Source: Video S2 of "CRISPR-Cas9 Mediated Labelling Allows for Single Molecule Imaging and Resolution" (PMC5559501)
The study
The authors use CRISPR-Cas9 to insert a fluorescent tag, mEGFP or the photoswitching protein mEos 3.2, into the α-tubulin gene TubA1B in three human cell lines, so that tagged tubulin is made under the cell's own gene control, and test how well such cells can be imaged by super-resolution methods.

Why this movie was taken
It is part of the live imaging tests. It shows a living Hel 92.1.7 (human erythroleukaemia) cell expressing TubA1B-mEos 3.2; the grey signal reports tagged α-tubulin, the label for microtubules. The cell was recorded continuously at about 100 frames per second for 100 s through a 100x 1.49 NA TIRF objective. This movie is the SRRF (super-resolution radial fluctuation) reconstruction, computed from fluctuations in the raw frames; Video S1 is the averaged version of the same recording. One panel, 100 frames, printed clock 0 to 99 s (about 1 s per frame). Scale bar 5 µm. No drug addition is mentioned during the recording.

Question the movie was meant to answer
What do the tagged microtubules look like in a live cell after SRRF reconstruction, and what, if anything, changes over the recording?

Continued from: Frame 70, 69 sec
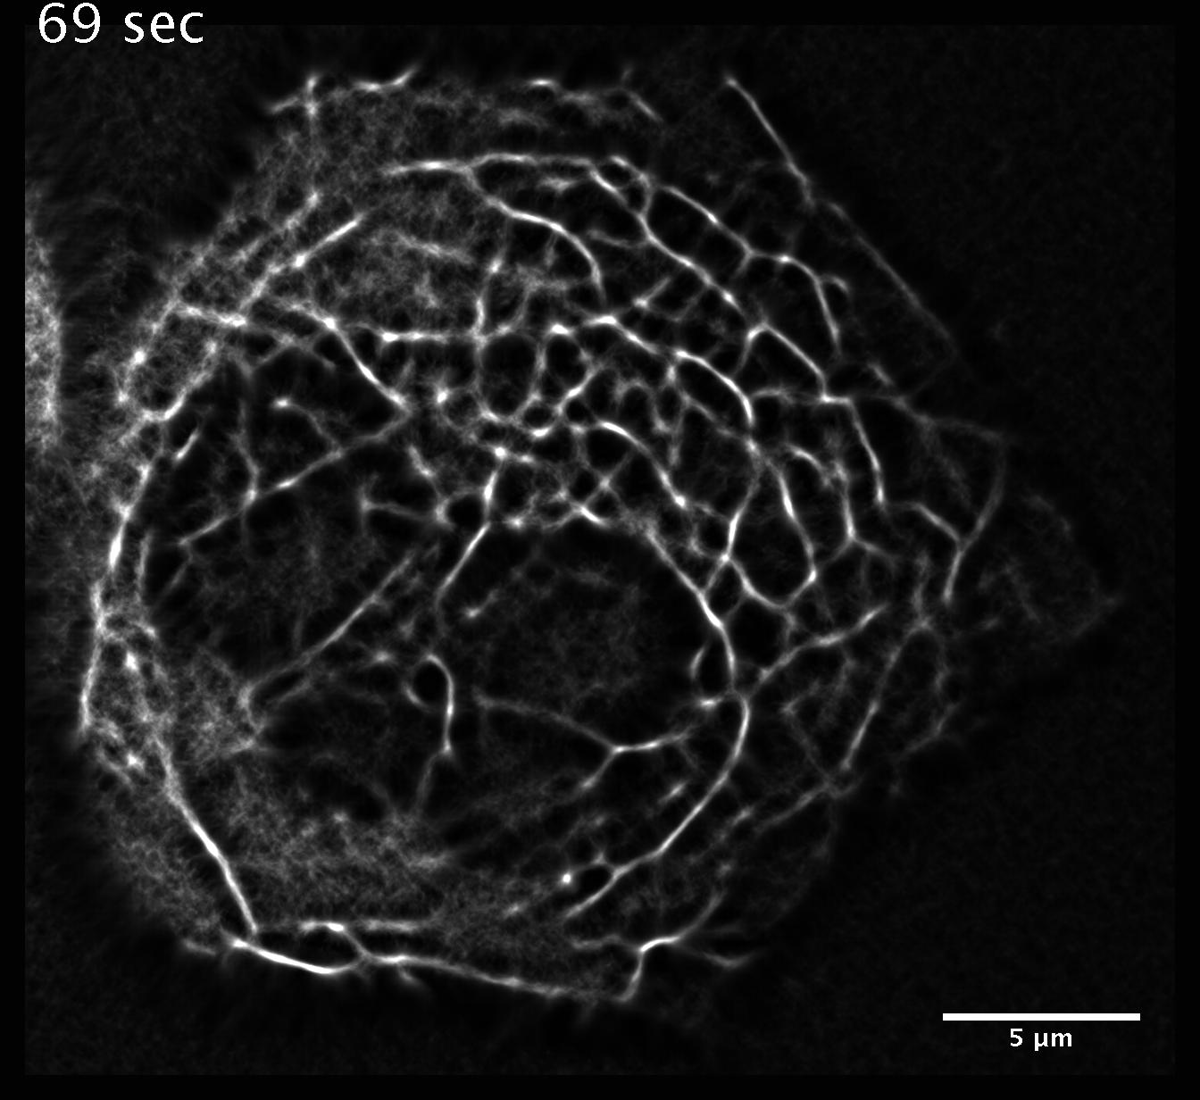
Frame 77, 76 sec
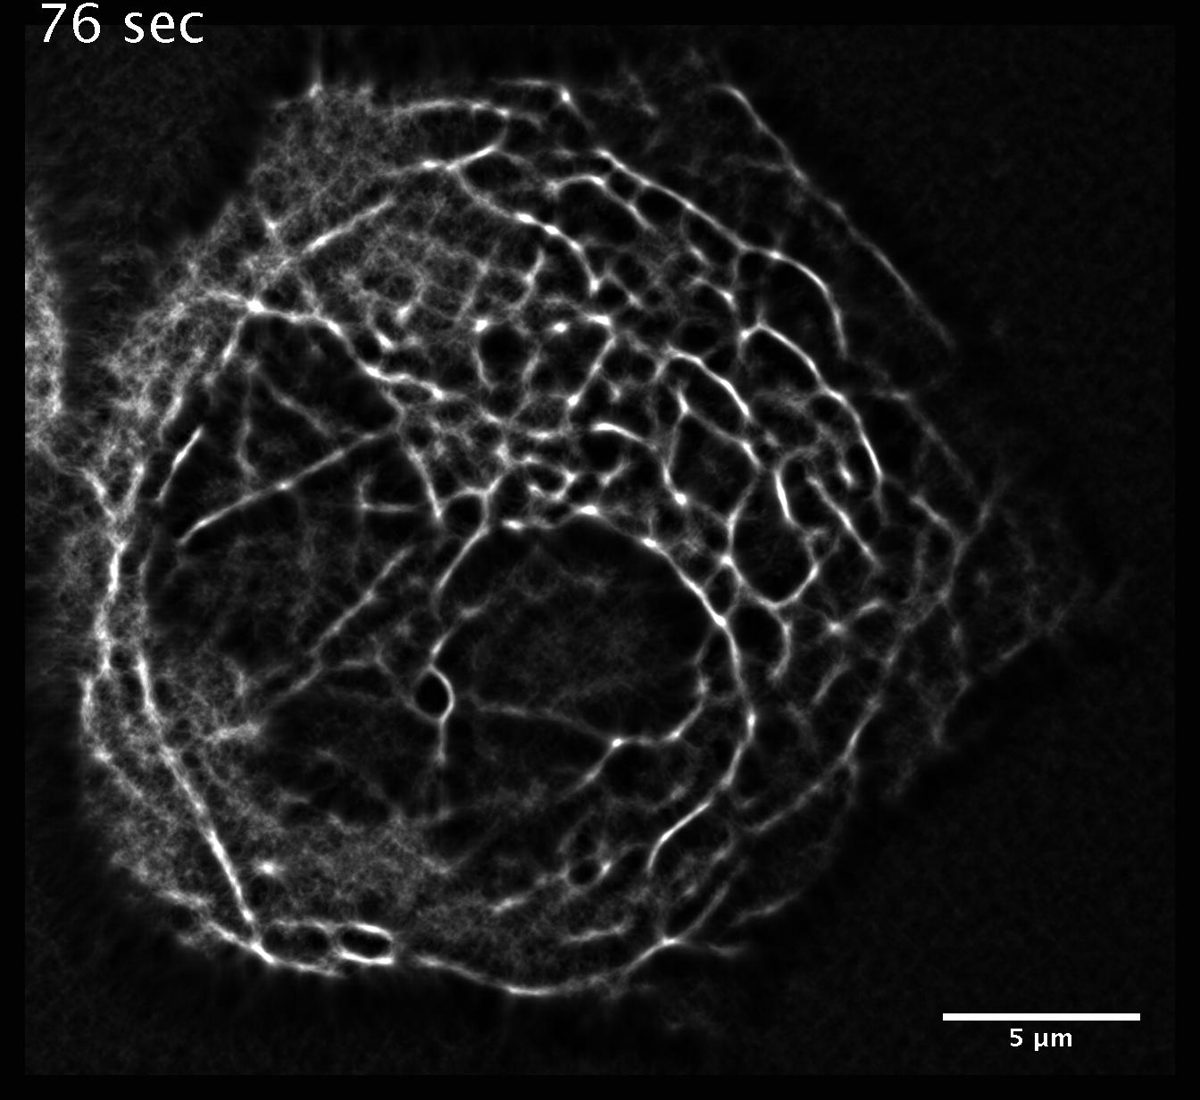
The cell removes bends from some microtubules and adds them to others, so forces on existing polymer still explain most of the change. At the lower margin, the outward kink relaxes from about 72 s, and by 76 s the filament runs smoothly into an oblique neighbour. This looks like released compression or a shifted contact, and further weakens growth there. The zigzag outer strand near the upper margin also smooths into a long arc.

The best growth candidate stops at the lower margin: its tip stays within a few tenths of a micrometre of its 69 s position. Contact may have stalled assembly, but would also halt sliding.

Above the dark interior, a straight filament bends inward late in the interval. Beside it, a submicrometre curl appears at about 70–71 s and is absorbed into the realigned network by 76 s. The micrometre-sized loop within the dark area instead persists and rounds up, so it is probably an anchored bend or stable crossing.

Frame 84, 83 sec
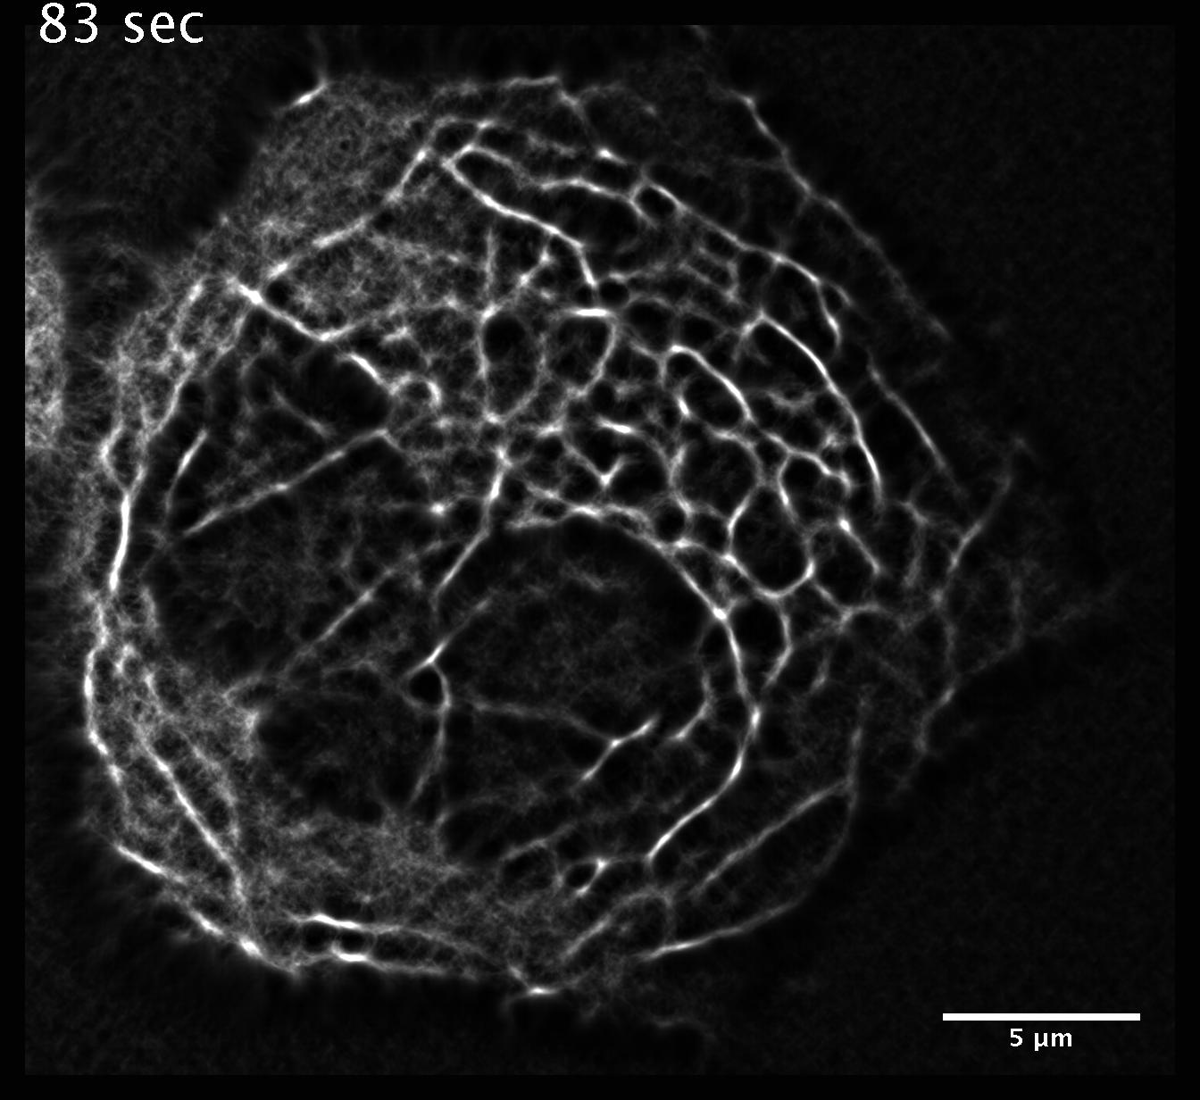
The cell keeps swapping contacts between existing microtubules, most strongly near the upper margin. There the straight filament lines up with the marginal arch by about 80 s, and the two then read as one bowed course. This adds several micrometres of continuity in seconds, so sliding or sideways capture fits better than assembly. Just inside, the long oblique filament breaks into segments from about 80 s, and one ends in a submicrometre hook by 83 s, consistent with compression, severing or a focal shift. The straight microtubule crossing the nearby dark area barely moves, so the rearrangement is local.

Along the lower margin, the small closed loop opens by 78 s into roughly parallel strands. Farther along, a smooth arc several micrometres long appears by 80 s, too fast for growth and probably existing polymer bowing outward or entering focus.

The former growth candidate buckles, and its end near the margin fades, so shortening cannot be separated from defocus. The interior loop becomes smaller and angular, making a rigid, stable crossing less likely.

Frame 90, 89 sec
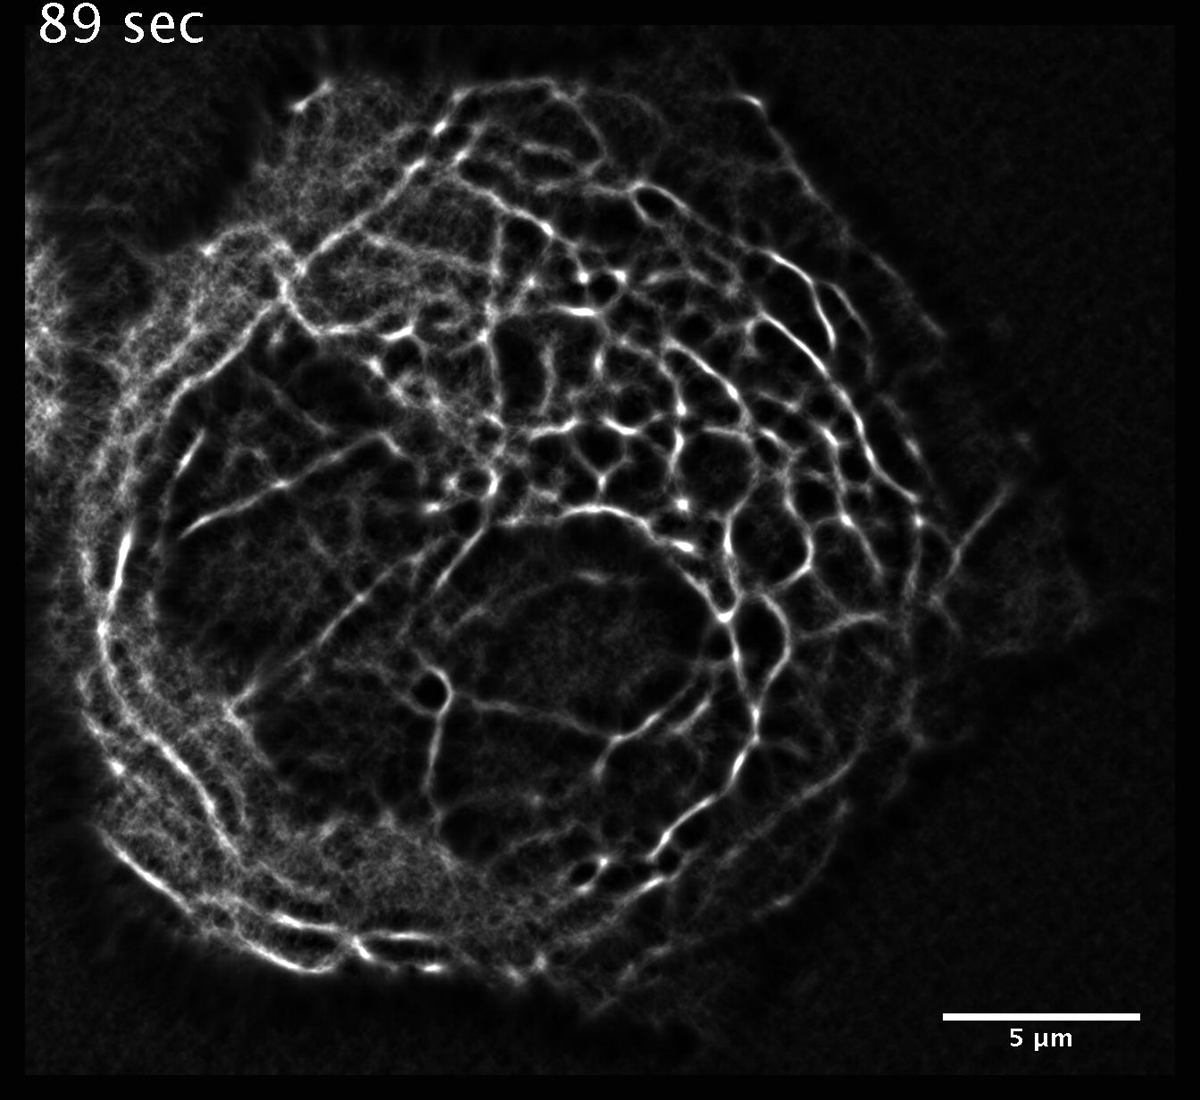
The cell again exchanges partners between flank microtubules while much of the interior stays put. Near the upper margin, the broken oblique filament is straight and continuous at 84 s, then parts again by 85–86 s. Reversal this fast makes the severing suggested in the last note unlikely; segments sliding or bending past each other fit better. The upper piece curves into the network, the inner piece fragments and its hook disappears. Their crossing with the flank shifts inward by just under 1 µm, opening briefly into a small ring at 86 s. The straight microtubule beside it hardly moves, so the force is local, probably motor pulling or cortical flow.

By 88–89 s the flank runs smoothly from this crossing into the inner lower strand, while the outer strand fades, another contact switch.

The lower-margin arc breaks into faint pieces by 88–89 s, consistent with polymer leaving the focal plane, although depolymerisation could also do this. The interior loop rounds up again, pointing to a flexible but persistent bend or crossing.

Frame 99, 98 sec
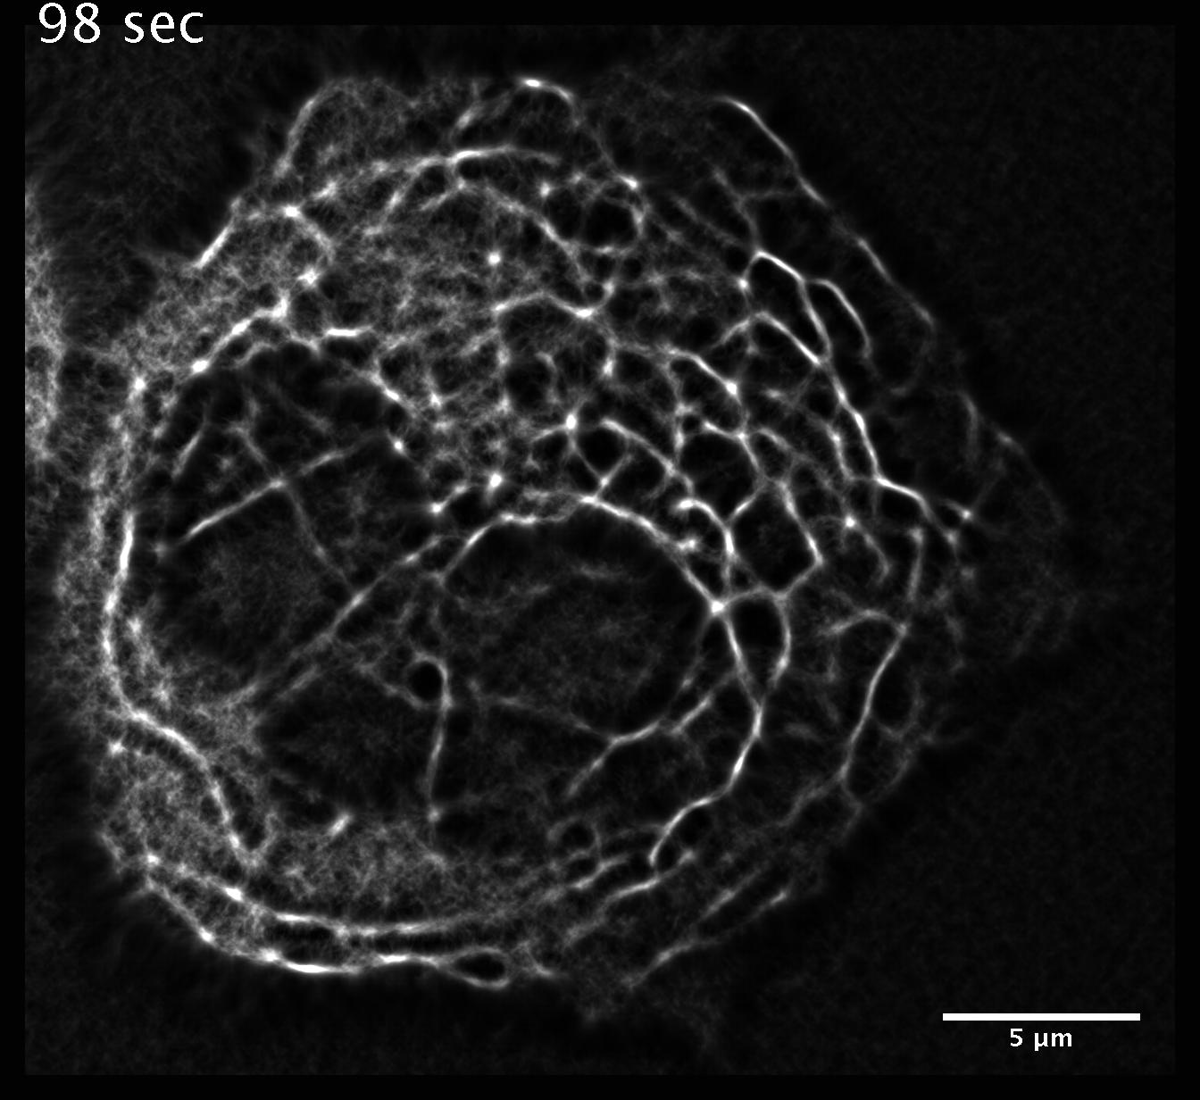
The cell makes one of its fastest rearrangements of existing polymer near the upper margin. By 92 s the straight filament has parted from the flank, which runs smoothly into the inner strand, though they separate again by 94–95 s. The adjoining oblique filament curls at its outer end at 94–96 s. By 98 s the straight course is gone and an arch several micrometres long spans this region. Two seconds is far too short for that much assembly, so sideways release or buckling of bent filaments, perhaps with a focal shift, is more likely.

The central arch also joins the oblique filament at its shoulder by 92 s, another partner switch. A faint filament crossing the straight microtubule in the dark area becomes continuous by 94–96 s, probably by settling into focus, although growth may contribute. The straight microtubule stays put, so the two probably just overlap. The interior loop looks more like an open hook by 98 s, favouring a bent filament.

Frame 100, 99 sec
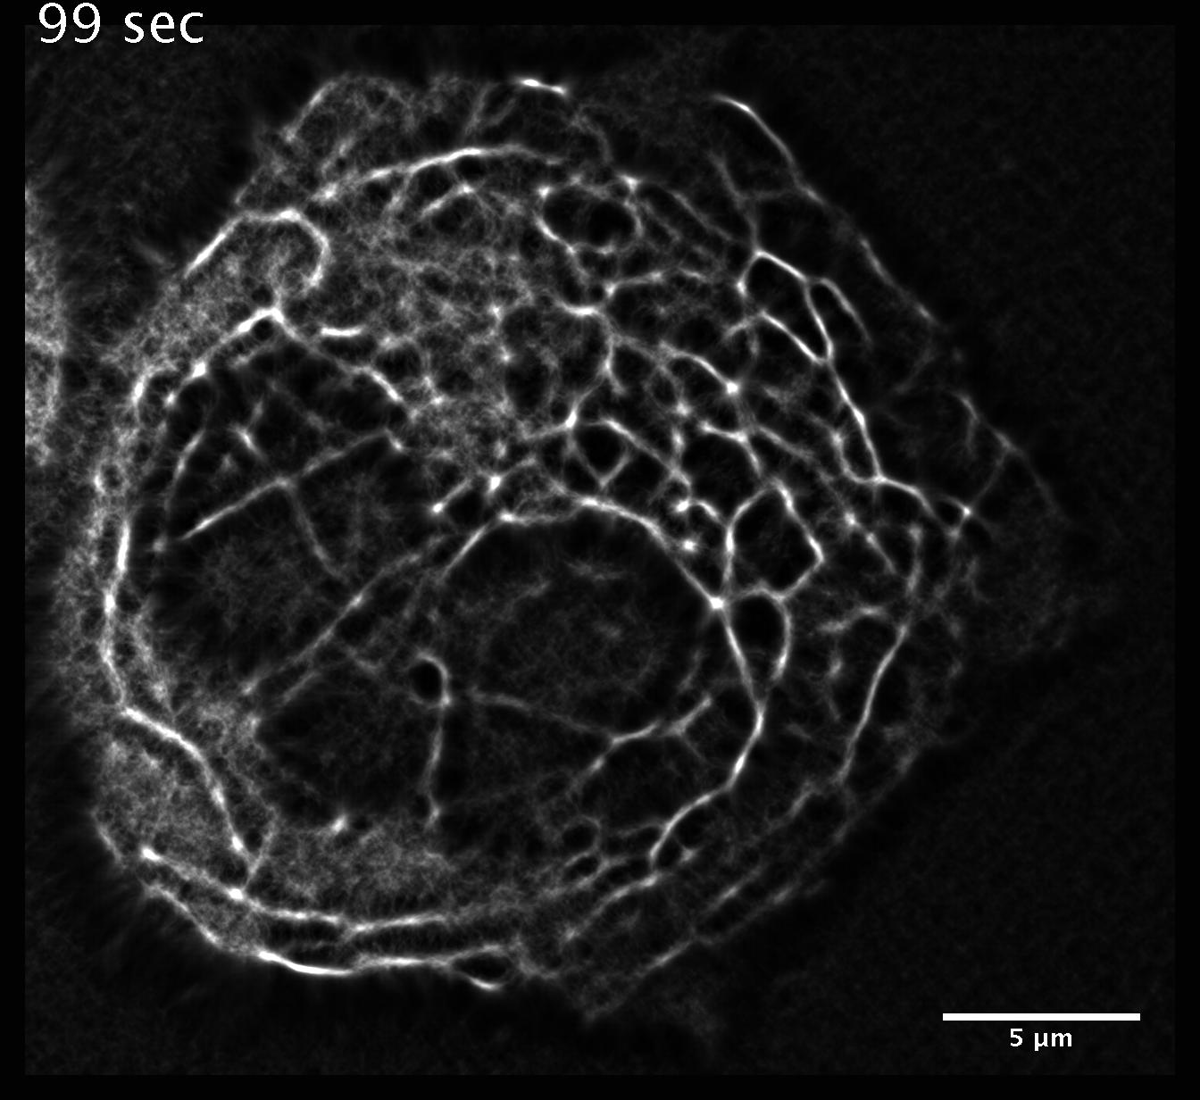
The cell makes one more local contact switch in its last second, too fast for assembly of the micrometres of filament involved. Near the upper margin, the uneven marginal strand now reads as one smooth hook about 2 µm across, curling inward with a free-looking end. Below it, the flank filament's upper end now meets the inner oblique segment in a sharp peak, probably where bent filaments overlap or press together. The straight microtubule in the dark area again holds its place, so the force or focal change is local.

The faint filament crossing it loses continuity in its upper half while its lower half persists. This weakens any suggestion of growth there at 94–96 s and favours intermittent focus or weak signal. The interior loop is now a clear open hook, its lower limb faded, further favouring a bent filament.

Over 100 s, the modest endogenous label resolves bending, sliding-like shifts and contact exchange in a largely persistent array. Individual growth or shrinkage remains unproven, because ends drop in and out of view and SRRF can merge or break close filaments.

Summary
This living Hel cell holds a dense cortical web of microtubules, α/β-tubulin polymers that in cells generally grow and shrink at their ends while motors, actin flow and anchorage bend or move them. Endogenously expressed TubA1B-mEos 3.2 enters enough polymer to reveal long, curved filaments at 0 s. Several arch around rounded dark bodies, probably nuclear lobes or large vacuoles.

Over 100 s the cell mainly repositions this polymer. By 38 s the flank has separated into two strands, and a filament inside it bends and breaks its course. From 42 to 56 s flank filaments exchange neighbours, while the central arch flattens, fragments and realigns. From 63 to 69 s a lower flank filament's end, previously almost still, advances about 2 µm, then stops and buckles. From 80 to 99 s the upper margin repeatedly breaks and remakes contacts, ending as a hook.

The straight microtubule in one dark area and the general course around the central dark region persist, so remodelling is uneven. Force acting on existing filaments is the likeliest cause, but motors and actin are unlabelled.

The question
The movie answers partly. The tagged microtubules look like sharp, mostly continuous, curved filaments forming a cortical mesh, clearly at 0 s and still recognisably at 99 s. The array clearly changes: comparing 0, 38, 69, 83 and 99 s shows bending, lateral shifts and exchanged contacts within a largely persistent framework. The 63–69 s advance, about 0.3 µm/s on average, could be growth, but it is jerky and accompanied by sideways movement, so sliding or release fits too, and no shrinkage is proven. Ends enter and leave the focal plane of this widefield recording, and SRRF can merge or break close filaments, so mesh nodes are not proven junctions. Without an untagged control, normal dynamics cannot be judged.

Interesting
First, one tight bend about 1 µm wide stays beside the central dark region: a hairpin at 0 s, it changes partner at 9–11 s, closes into a loop by 21–23 s and becomes an open hook at 98–99 s. It may mark local anchorage or motor-driven looping. Confidence is high for persistence, low for cause. Imaging with dynein or cortical-anchor markers, plus acute motor inhibition, would test this.

Second, the straight microtubule crossing the dark area near the flank shifts about 0.5 µm over the first 42 s, then stays within about 0.2 µm while flank filaments nearby move. It may be anchored, or held between a rounded organelle and the cortex. Confidence is high for the difference, low for mechanism. Label nucleus, actin and EB1, then disrupt actin.

Third, diffuse signal spreads from mainly the lower flank at 0 s to much of the upper region by 99 s. It rises by about a third on the display scale of the averaged recording too, while the central dark body hardly changes, so SRRF degradation alone is not the cause. Cell thickening or settling, filaments leaving focus or rising free tubulin could explain it. Confidence is high for the spread, low for disassembly. Three-dimensional imaging, lower illumination and taxol-stabilised cells would separate these.

